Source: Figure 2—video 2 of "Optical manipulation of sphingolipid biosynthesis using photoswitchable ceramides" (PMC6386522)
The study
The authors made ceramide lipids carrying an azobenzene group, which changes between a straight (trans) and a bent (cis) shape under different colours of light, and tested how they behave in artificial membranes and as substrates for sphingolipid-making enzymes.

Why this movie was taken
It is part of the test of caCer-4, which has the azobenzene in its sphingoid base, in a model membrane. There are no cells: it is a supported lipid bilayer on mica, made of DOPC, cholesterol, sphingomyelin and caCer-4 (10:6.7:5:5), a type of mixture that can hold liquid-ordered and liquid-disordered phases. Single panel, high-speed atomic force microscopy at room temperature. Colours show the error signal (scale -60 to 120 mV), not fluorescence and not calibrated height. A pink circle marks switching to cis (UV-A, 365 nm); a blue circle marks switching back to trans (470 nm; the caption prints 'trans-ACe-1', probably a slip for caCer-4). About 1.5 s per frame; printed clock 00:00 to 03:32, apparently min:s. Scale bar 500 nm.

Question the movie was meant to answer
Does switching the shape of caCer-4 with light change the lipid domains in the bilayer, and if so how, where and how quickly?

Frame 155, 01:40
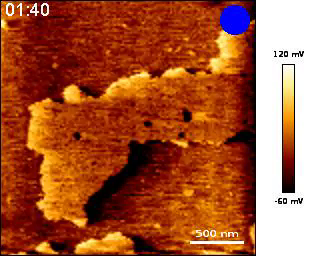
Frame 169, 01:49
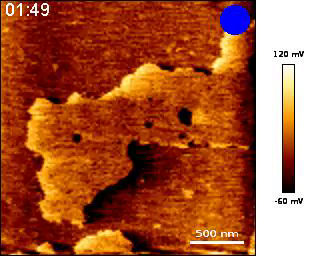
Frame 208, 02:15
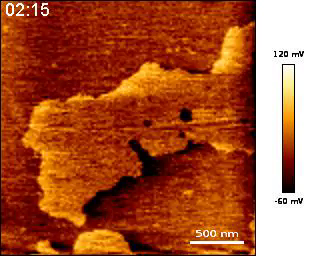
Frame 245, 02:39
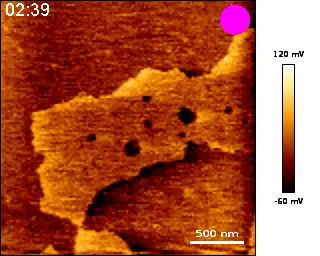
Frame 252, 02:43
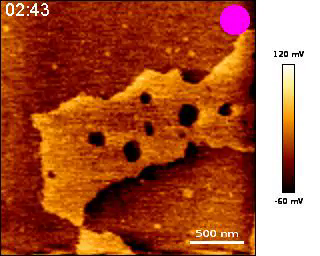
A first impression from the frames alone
The outer border reverses under 470 nm but the internal pits do not. Frames: under both 470 nm pulses the upper and left borders regrow past their UV-A positions. The internal pits contract for only a few seconds and then reopen (frames 155-186 and 291-316). At the end the outline is enlarged, yet the pits cover about as much area as under the second UV-A pulse. A single shift in the Lo/Ld balance should move both kinds of boundary the same way. Inference: enclosed Ld may be unable to exchange lipid with the outer Ld reservoir, or Lo tightening around trans-caCer-4 may expel DOPC into the nearest pits. The topology of the Ld phase would then decide whether the light response is reversible.

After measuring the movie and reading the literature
Fluid holes shrink, then rewiden, under blue light
In one ordered lipid island, blue light made the edge grow and the fluid holes shrink within seconds, but in both blue pulses the holes then widened again; in the one cycle filmed long enough they shrank afterwards, so they are not irreversible.

What speaks against the finding comes first. The claim that internal pits do not reverse fails in the only cycle that can be judged (1 of 1): after the first 470 nm pulse the left pit closes completely and the right pit shrinks from 138 to 49 px2. The second cycle ends about 4 s after the lamp goes off. In the caCer-3 height movie pits do not clearly re-open in either 470 nm pulse (late slopes +5.8 [1.8, 8.2] and 0.1 [-10.7, 5.1] px2/s). Pulse length, power, heating, height and retrace could not be tested.

What is seen. The film shows one liquid-ordered island of a caCer-4 bilayer, in 142 distinct scans. In 2 of 2 pulses of 470 nm the upper and left border jumps past its dark position within one to three scans (2789 dark, then 3783 and 3893). Pits shrink at the same moment, so both boundaries first move the same way. The pits then widen: 126 to 49 to 183 px2 in pulse 1 and 811 to 497 to 699 in pulse 2. Pit by pit, 2 of 4 re-open in pulse 1 and 6 of 6 (5 of 6 at the strict threshold) in pulse 2. A neighbouring pit that stays the same size argues against a feedback change, though contrast does shift at the light onset.

What is inferred. I favour a self-limited relaxation: ordered lipid spreads fast at the rim, leftover disordered lipid gathers in existing pits, and these later drain. Permanent trapping is unlikely. I had considered that pits follow the lamp itself. Fitted turning points agree with lamp-off in 3 of 6 events, including pulse 1 (119.5-120.3 s against 120.0), but come 2-5 s early in 3 of 6, all under UV-A. I therefore give that reading 20%.

The paper. The text says lakes shrink and ordered area returns; Figure 2c pools border and pits and already plots the overshoot; Figure 2b shows lakes persisting after 470 nm. So the border/pit asymmetry is visible in print, and it repeats in caCer-3 (1 of 1 movie). In the nearest other paper opened, photo-Gb3 membranes, blue light removes lakes completely. What remains new is only the shrink-then-rewiden course of the pits in one caCer-4 domain, cause unknown. It is a modest kinetic detail.

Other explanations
A. Pits follow the lamp being on (photocycling), about 20%, lowered after a new test. Turning point of pit area against lamp-off: interval includes lamp-off in 3 of 6 events (caCer-4 470 pulse 1: 119.5-120.3 vs 120.0; caCer-3 UV1: 45.6 [44.1, 46.4] vs 46.3; caCer-3 470 pulse 2: 162.2 [154, 164.5] vs 160.4, a weak bend). In 3 of 6 it comes earlier: caCer-4 UV1 53-54 vs 58.0, UV2 169 vs 172.8, caCer-3 UV2 133.3 [132.5, 134.8] vs 135.0. For: pits grow through a 34 s UV pulse in caCer-3. Against: those early turns, and caCer-3 late-470 slopes of only +5.8 [1.8, 8.2] and 0.1 [-10.7, 5.1].
B. Sealed-off Ld, topology decides reversibility (first reader, strong form), about 7%. Against: pits respond at once to 470 nm; left pit vanishes; pits drain after UV in both movies. For a weak form (slow exchange): caCer-3 pit area stays high (535 dark, 1272 after cycle 1, 2471 at end), but it too falls (-21 px2/s) after the last pulse.
C. Lamp or cantilever heating, about 10%. Untested; simple heating should also pull the Lo border in, and it does not.
D. Feedback, tip or display artefact, about 8%. Against: r2 and pit depth steady, two thresholds and half-depth agree. For: contrast and Ld specks change at 470 nm onset, error channel only, and the caCer-3 height movie does not reproduce re-opening.
E. Coalescence/ripening, about 5%: pits merge in caCer-3, but several separate caCer-4 pits grow together.

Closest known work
Nearest: PMC6386522 (source, opened): same movie, lakes shrink, Lo expands, overshoot plotted, lakes persist. What is left as new: only the shrink-then-rewiden time course of the pits within a 470 nm pulse.
PMC12414666 (opened; photo-Gb3, pore-spanning membrane): UV makes Ld lakes that partly vanish in the dark, blue light removes all the rest. Same: dark draining, closure on trans switch. Differs: no re-opening, freestanding membrane, lake counts.
PMC7115998 (opened, passages; PhoDAG-1): trans switch dissolves or shrinks Ld domains; no re-opening described in the passages read.
PMC9536078 (opened, passages; azo-PC vesicles): domain number and area change with light; no pit/border comparison.
PMC10625111, PMC8998648, PMC10350456: titles/abstracts only, not opened. Frank et al. 2016 (earlier azo-ceramides by AFM) is cited by the source but was not read, so prior mention there is not excluded.

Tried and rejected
My earlier reading that pit growth tracks the lamp regardless of colour was tested by turning-point fits and weakened: 3 of 6 events fit, 3 turn 2-5 s early. Loose pit threshold within the traced domain counted noise as pits and was dropped. caCer-3 outlines in checks leaked to the frame edge; a check lost the upper lobe in frames 74-101, so caCer-3 overshoot rests on other frames and on inspection. Conservation of net Lo (pit gain equals slow border gain) was not kept: top+left border is flat during re-opening. A fixed lag was not fitted (two pulses, 1.5 s scans); re-opening starts roughly 3-6 s after the border jump. Searches found no report of re-opening.

